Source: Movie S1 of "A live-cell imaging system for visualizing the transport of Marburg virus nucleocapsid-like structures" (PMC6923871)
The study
The authors set up a non-infectious assay, usable outside BSL-4 laboratories, to film Marburg virus nucleocapsid-like structures (a core complex of NP, VP35 and VP24 with viral RNA) in living cells expressing viral proteins, and to test which parts of the cytoskeleton matter.

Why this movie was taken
It is the basic recording of the system, with no drug added. Huh-7 human hepatoma cells were transfected with plasmids for NP, L, VP35, VP24, VP40, GP, a Marburg minigenome, T7 polymerase and VP30-GFP, and filmed at 18 h post-transfection. The single greyscale panel shows VP30-GFP; VP30 associates with nucleocapsids, but GFP signal can also come from VP30 alone. The paper does not identify the individual bright or large grey shapes in this view. Images were taken every 2 s for a stated 90 s; the file has 42 frames, which at 2 s spans about 82 s. No clock is printed. Scale bar 10 µm.

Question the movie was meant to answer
How do the VP30-GFP signals behave over time in these cells, in shape, position and any movement?

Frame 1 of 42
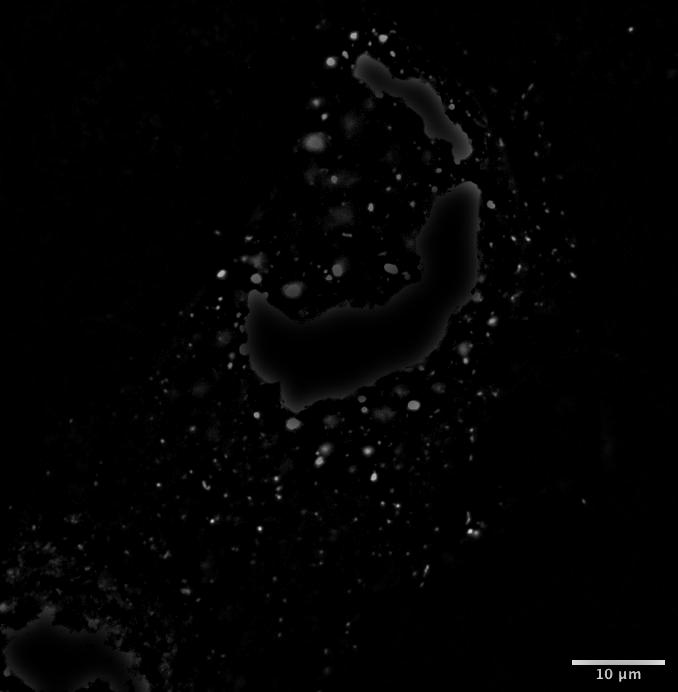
These Huh-7 cells are building Marburg virus nucleocapsid-like structures from plasmids, without infectious virus. In filovirus-infected cells, NP coats the viral RNA and assembles with VP35 and VP24 into a helical core, typically within cytoplasmic inclusion bodies. Released cores travel to the plasma membrane, where VP40 and GP support budding; other work on Marburg virus ties this transport to actin polymerization. VP30-GFP binds NP and so marks the cores, but it can also accumulate without them. The recording asks whether these signals keep their shape and whether they travel, providing the undrugged baseline for later cytoskeletal tests.

At 18 h, the cell already holds VP30-GFP in several forms. Rounded bodies about 1–2.5 µm wide cluster around a large curved mass and are probably inclusions. Farther out, the cytoplasm contains many small puncta and a few short rods roughly 1 µm long, close to the known length of a Marburg nucleocapsid, making the rods the best candidates for single structures. The large mass may be a merged inclusion or concentrated VP30-GFP; its dim interior may be a display-processing effect, so it need not be hollow. A similar mass at the field's edge probably belongs to a neighbouring cell. One frame cannot show which structures move.

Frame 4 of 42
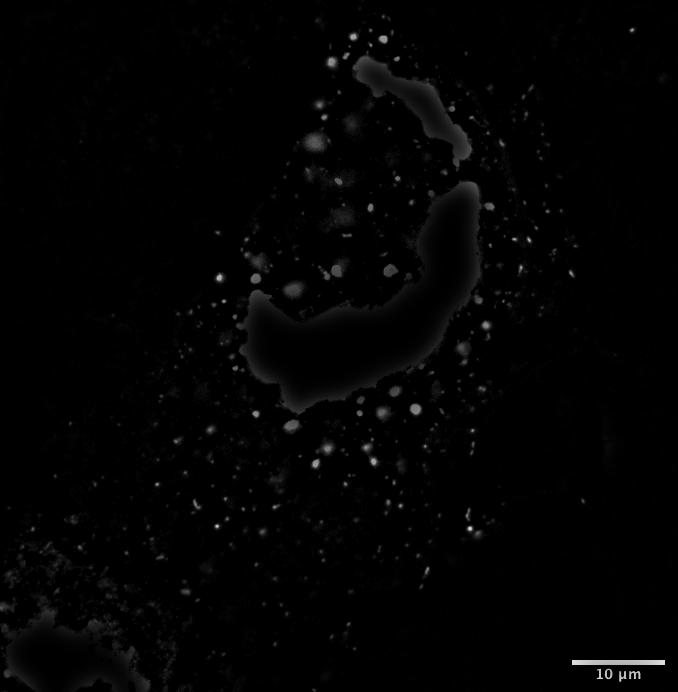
The cell is moving some VP30-GFP structures while holding others in place, so the puncta and rods are not one uniformly mobile population. One short curved rod, below the large mass, keeps roughly the same length as it travels about 2.3 µm away from it in 6 s, near 0.4 µm/s and slowing. Its retained shape and sustained direction fit a transported nucleocapsid-like structure better than free diffusion; filovirus nucleocapsids reach up to about 0.4 µm/s in cytosol (PMC9333320). Small puncta make similar straight moves, about 2 µm in 6 s, and one runs toward the large mass, so transport here is not only outward. Other rods, including one beside a pair of bright spots, barely move and may be tethered or awaiting transport.

A larger bright body moves about 1.6 µm toward the large mass, mostly in the first 2 s, then nearly stops. That burst could reflect brief motor or actin forces or cytoplasmic flow, and the body need not be a nucleocapsid. The large mass stays put, and the rounded bodies around it mostly jostle or change focus, consistent with anchored inclusions.

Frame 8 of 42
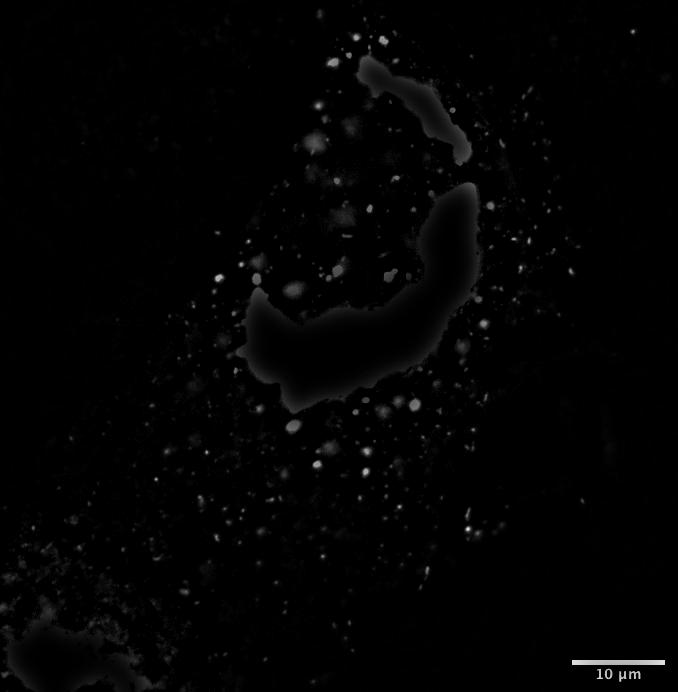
The cell's transport of VP30-GFP structures now looks intermittent for some and sustained for others. The curved rod that was moving away from the large mass has lost its direction: it ends only about 0.8 µm away after 8 s, slightly back toward the mass, while swinging from upright to flat within 2 s and upright again by 6 s. It keeps roughly its length until its outline blurs at the end, so it behaves like a single stiff body turning in place. It has probably lost its propulsion; a passing attachment, thermal rotation or tilting through focus could contribute.

Farther out, toward the neighbouring cell, a punctum that had been still sets off and travels about 2.2 µm in a nearly straight line at 0.27 µm/s, with a dimmer one following almost the same path. A shared route suggests a common track, although this label cannot show which filament. Near the lower margin another punctum runs about 1.9 µm the opposite way, toward the large mass.

Rods at the lower margin hold position and angle, which supports tethering. In the bright pair below the mass, one body drifts about 1.3 µm while its partner stays almost still, arguing against bulk flow. Inside the mass's curve, one rounded body becomes two-lobed by budding, docking or overlap.

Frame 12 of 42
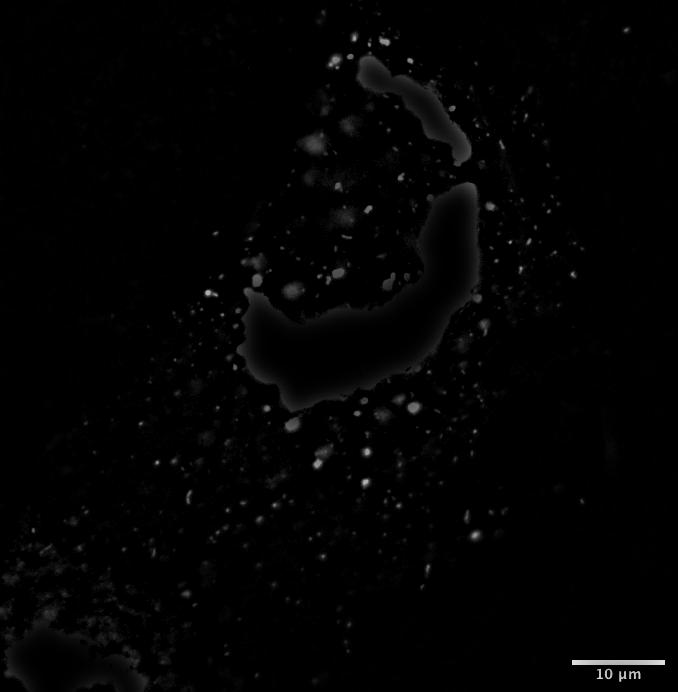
The cell keeps moving VP30-GFP structures independently of one another, and their motion starts, stops and changes direction. Along the cell's outer left edge, a punctum that had been creeping outward turns sharply and travels about 2.3 µm in 8 s the other way. Below the large mass, another runs about 2.9 µm outward at 0.36 µm/s without pausing. Persistence at this speed favours active transport over diffusion, although neither punctum can be identified as a nucleocapsid by shape. The curved rod shifts only about 1.3 µm sideways, lies nearly flat midway, then stands upright again, like a stiff body loosely held or free to turn.

Larger bodies move too, so motion alone does not identify a nucleocapsid. One at the left end of the mass travels about 2 µm away from it, covering nearly half in a single 2 s step. In the bright pair below, the outer member moves another 1.1 µm outward while its partner stays put, again pointing to local forces or tethers. At the lower margin, a bright spot meets a dimmer neighbour, by contact, fusion or overlap, while the adjacent rod holds its place. The two-lobed body persists, making a chance overlap less likely.

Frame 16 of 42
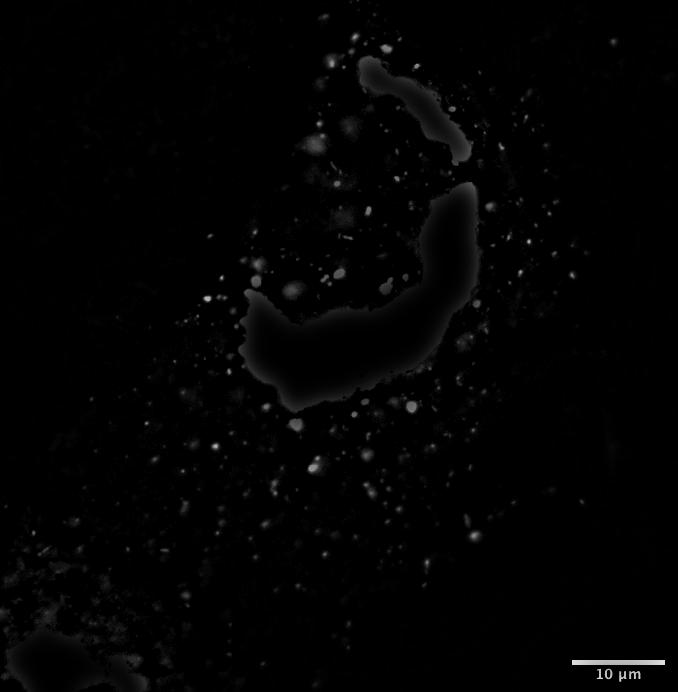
Directed transport continues in small puncta while the long curved rod does not share it. The left-edge punctum runs another 2.7 µm in 8 s, nearly straight at about 0.35 µm/s. In the lower cytoplasm, one punctum moving outward meets another coming the other way along the same line; within 4 s they are apart again, having passed or exchanged directions. Traffic in both directions on one path argues against bulk flow and suggests a shared filament or bundle. The curved rod lies nearly flat midway and is roughly upright but blurred at the end, shifting only about 1 µm: more turning than travel, as for a loosely held or freely tumbling structure.

In the bright pair, the inner body stays in place but dims and blurs, probably leaving the focal plane rather than losing VP30-GFP. The outer one moves nearly another 1 µm away and lengthens into a paired shape; separation, a second particle or rotation could each explain it. To their left, a compact spot sharpens within 2 s, slips about 0.8 µm in the next 2 s, then nearly stops.

The rod at the lower margin and its bright neighbour hold still, as does the large mass, supporting local tethering. The two-lobed body persists.

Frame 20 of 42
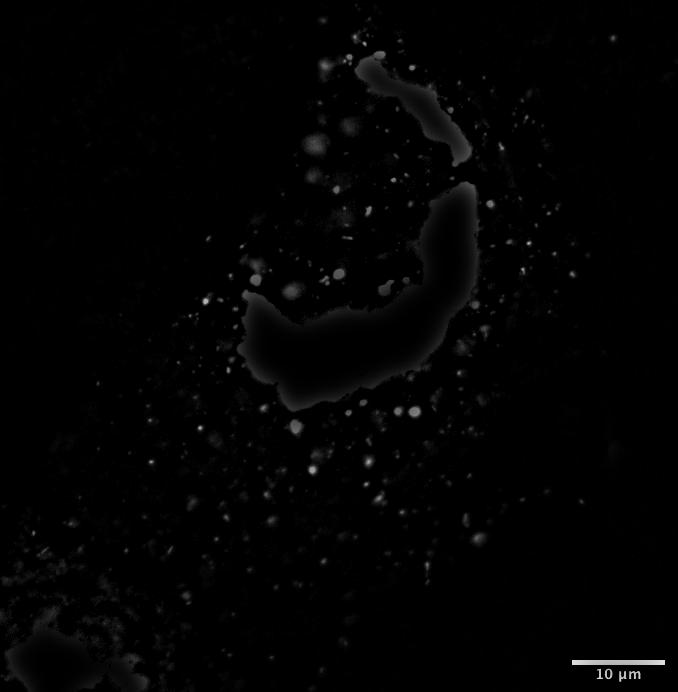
The cell holds most VP30-GFP structures near where they were, but a few still travel. The left-edge punctum advances about 1.8 µm, and inside the large mass's curve another runs 2.2 µm straight at 0.27 µm/s until it touches a second punctum. Beyond the lower right margin, a punctum creeps outward about 1 µm along a straight line, at 0.12 µm/s, probably in a thin process; nucleocapsids in filopodia move at about 0.1 µm/s (PMC4199773).

In the bright pair, the outer member's paired shape resolves within 2 s into two bodies, which end about 2 µm apart; that favours separating particles over one rotating particle. The inner partner shifts slightly outward and sharpens again, supporting the view that it had left focus. Close to the large mass, a dim body becomes a compact spot over the last 4 s beside a steadier one, probably by moving into the focal plane, since new assembly would likely be slower.

The long rod, now blurred, is still elongated as it swings from oblique to flat and back within about 0.8 µm, so it is probably still tumbling, slightly out of focus. The lower-margin rod holds while its bright neighbour drifts about 0.5 µm away, suggesting that the rod's tether is its own. The two-lobed body and large mass persist.

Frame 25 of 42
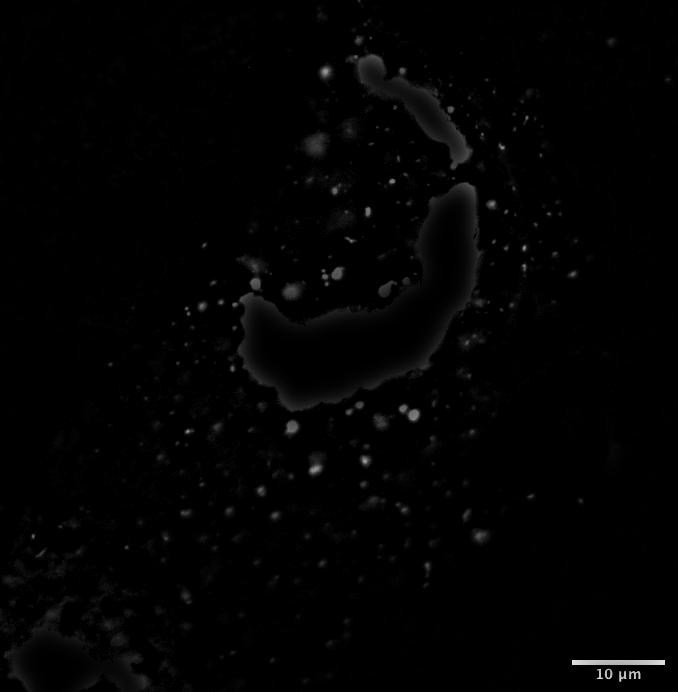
The cell still transports single VP30-GFP puncta over microns while its larger bodies mostly meet or pass in depth. The left-edge punctum keeps going, another 2.5 µm in 10 s at 0.25 µm/s. Along the straight line beyond the lower right margin, two puncta approach head-on, one outward at about 0.1 µm/s and one inward at nearly 0.2 µm/s, and touch by the end. If this is a thin process, as is likely, its traffic runs both ways.

At the far tip of the narrower mass, a small bright body that lay against the edge is no longer separate, and the tip has become a rounded knob about 3 µm wide. Docking or fusion is possible, as expected if these are fluid inclusions, but overlap in depth could look the same. The compact spot left of the bright pair is briefly joined by a second sharp spot. Only one remains sharp, under a persistent haze, so the partner probably left focus. Just beneath the large mass, the smaller of two bodies closes on its steadier neighbour from about 1.8 to 1.4 µm, consistent with loose confinement.

The lower-margin rod nearest the bright body tilts and blurs but shifts only about 0.5 µm; its tether, if present, permits turning. The long rod, blurred but still traceable, shifts about 1.4 µm.

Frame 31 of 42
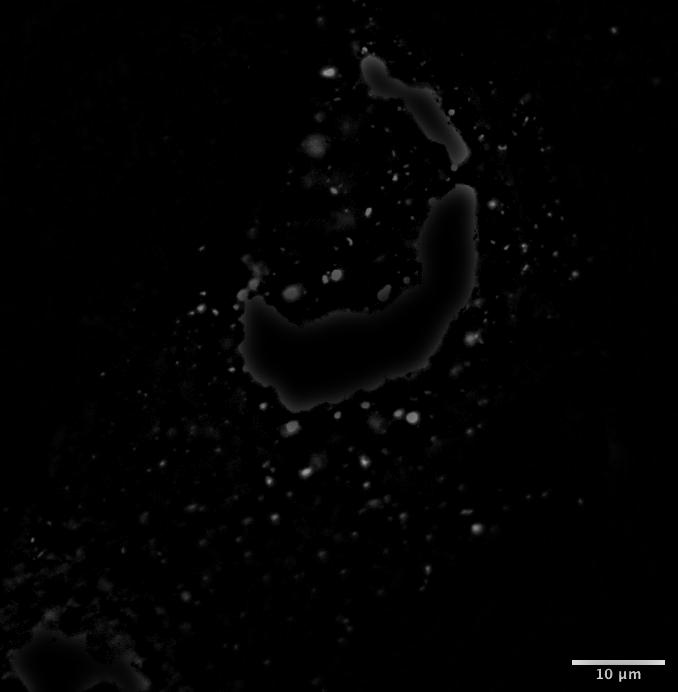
The cell now reverses one of its long VP30-GFP runs. The left-edge punctum advances about 1 µm more, then turns at 4 s and runs back 2.1 µm by the end, close to its outward path. Reversal of one punctum on nearly one route fits a filament track or bundle that supports travel both ways, and is hard to explain by flow. On the straight line beyond the lower right margin, the two touching puncta part; one is carried outward about 1.5 µm and the other stays near the meeting point, so they either passed or rebounded.

Most larger bodies turn, separate and make short local moves. The two bodies just below the large mass hold their spacing at first, then part steadily from about 1.4 to 3 µm, mainly because the smaller one moves. That weakens my earlier reading of loose confinement: any link between them was temporary. The compact spot left of the bright pair drifts about 1 µm away from its haze, showing that they are separate structures.

The rod nearest the bright body at the lower margin turns from nearly upright to nearly flat while its centre shifts less than about 0.5 µm, supporting a tether that permits rotation. The two-lobed body also swings but stays joined, favouring a real connection. The narrow mass's rounded tip slims slightly within about 4 s as the notch behind it fills, so overlap or a depth change is more likely than stable fusion.

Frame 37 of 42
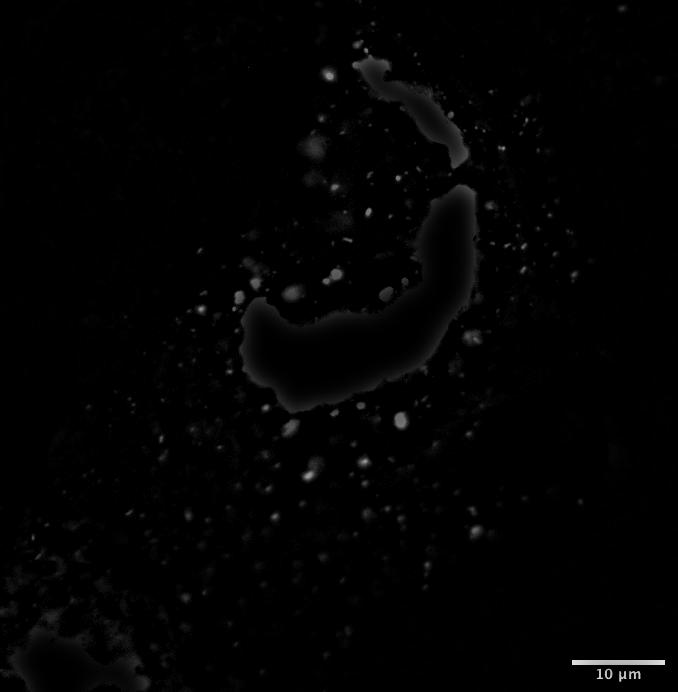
A larger VP30-GFP body beneath the large mass and its smaller neighbour appear to coalesce, the best sign so far that some of these structures are fluid inclusions. Lying about 1.6 µm apart, they touch within 2 s, form one sideways-elongated body by 4 s and round up into a larger, nearly circular one by 6 s. Viral condensates in other systems fuse into larger spheres (rabies Negri bodies, PMC5498545), while a rigid nucleocapsid should keep its length. The body lengthens slightly at right angles late on, so one particle swinging over the other in depth remains possible.

Transport of small puncta is also strong. The left-edge punctum runs 3.9 µm in 12 s, nearly straight at 0.32 µm/s, back along the edge. Inside the large mass's curve, another turns and then travels about 3.4 µm at close to 0.3 µm/s, within the 0.2–0.3 µm/s reported for nucleocapsids in Marburg-infected cells (PMC4199773).

Elsewhere, contacts stay temporary. At the large mass's left end, a rounded body parts from its neighbour, from about 1.6 to 2.3 µm, mostly in the first 2 s. The narrow mass's far tip flares sideways as bright bodies lie against it; it deforms, or they overlap it. The two bodies that had parted keep their 3 µm spacing, and the lower-margin rod turns and blurs nearly in place.

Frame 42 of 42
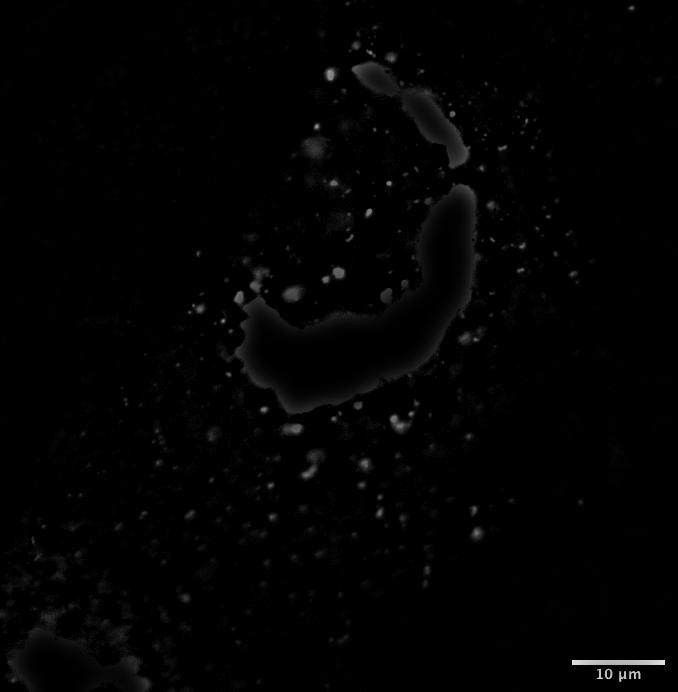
The cell undoes the apparent fusion beneath the large mass, so I now doubt my earlier reading of it as the best sign of fluid inclusions. The rounded body tilts and lengthens within 2–4 s and becomes lobed by 6 s. A separate small body appears alongside and then forms one horn of the final crescent, so at least three bodies are involved. A stable droplet fusion should have stayed round; overlapping or loosely linked bodies turning through the focal plane fit better.

Directed transport is plain at the same time. In 10 s the left-edge punctum goes another 3 µm, one punctum inside the large mass's curve runs 3.3 µm toward the mass's arm, another there runs about 3 µm away from it, and one near the upper left margin runs 3.2 µm outward, all near 0.3 µm/s. Opposed runs at one speed point to active movement along tracks rather than flow.

The narrow mass's flared tip slims again within about 4–6 s, and a separate bright body sits beside it at the end, favouring overlap. The mass then narrows sharply to a neck, mainly in the last 2 s; one frame cannot distinguish pinching from a focus or display change. The large mass stays anchored. This undrugged cell shows directed runs of small puncta amid larger bodies that mostly turn, touch and separate; the recording itself does not test actin's role.

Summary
These Huh-7 cells make Marburg nucleocapsid-like structures from plasmids. NP, VP35, VP24 and viral RNA form the core, and VP30-GFP reports NP-associated material, although it can also gather without cores. In infected cells, cores leave inclusions and are carried toward budding sites by actin-driven transport, at about 0.2–0.3 µm/s in the cytoplasm and 0.1 µm/s in filopodia (PMC4199773).

Here the large curved mass, probably an inclusion, stayed anchored for 82 s, shifting only about 0.5 µm, while small puncta made straight runs around it throughout. About 50 moves exceeded 2.5 µm, roughly ten times the chance expectation, and a dozen exceeded 4 µm; the faster ones went at about 0.2–0.4 µm/s, in opposing directions. One punctum on the left edge turned, ran about 9 µm, reversed at about 52 s and retraced its route. A curved rod travelled about 2.3 µm in the first 6 s, then mostly tumbled; a blurred body, probably the same rod, stayed close by to the end. Other rods held position while changing angle. Rounded bodies met and parted; one apparent coalescence by 72 s had come undone by 82 s. The lower cytoplasm blurs late, so a focus change may hide later runs.

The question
Largely answered for behaviour. VP30-GFP takes the form of large anchored masses, rounded bodies, puncta and short rods, with no single behaviour. Frames 1–4 show the rod's run with its shape retained; frames 4–16 show it turning. Frames 8–42 show the left-edge punctum's run and reversal, frames 20–31 two puncta meeting and parting in a probable thin process, and frames 37–42 four runs of about 3 µm. Rods near the lower margin stay close to their starting places. Frames 37–42 also show reversible contact between larger bodies.

The movie does not establish which signals are nucleocapsids, what drives them or whether they reach the membrane. In the companion recordings, similar runs appear with DMSO and nocodazole and none with cytochalasin D, which fits actin-based transport; but each is a single cell, and almost everything in the cytochalasin D cell is still.

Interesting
1. Runs reverse, and puncta follow or meet each other on the same lines. Mixed-polarity actin bundles, or new propulsion after a stop, could explain this. High confidence in the runs, low in the cause; test with labelled actin and faster imaging.

2. Rods rotate without travelling: the one beside the bright pair at the lower margin turns nearly flat by frame 31 yet stays within about 1.1 µm throughout. A flexible tether or a small cytoskeletal cage could explain this. Moderate confidence; test with volumetric imaging and cytoskeletal drugs.

3. Bodies touch without stable fusion, the two-lobed body drifts about 3 µm toward the mass, and the narrow mass is necked at frame 42. Inclusions may be gel-like or coated, and the mass may be dividing; slow flow, depth overlap or a display change could also explain these. Low confidence; test with z-stacks, longer unprocessed recordings, FRAP and NP labelling.

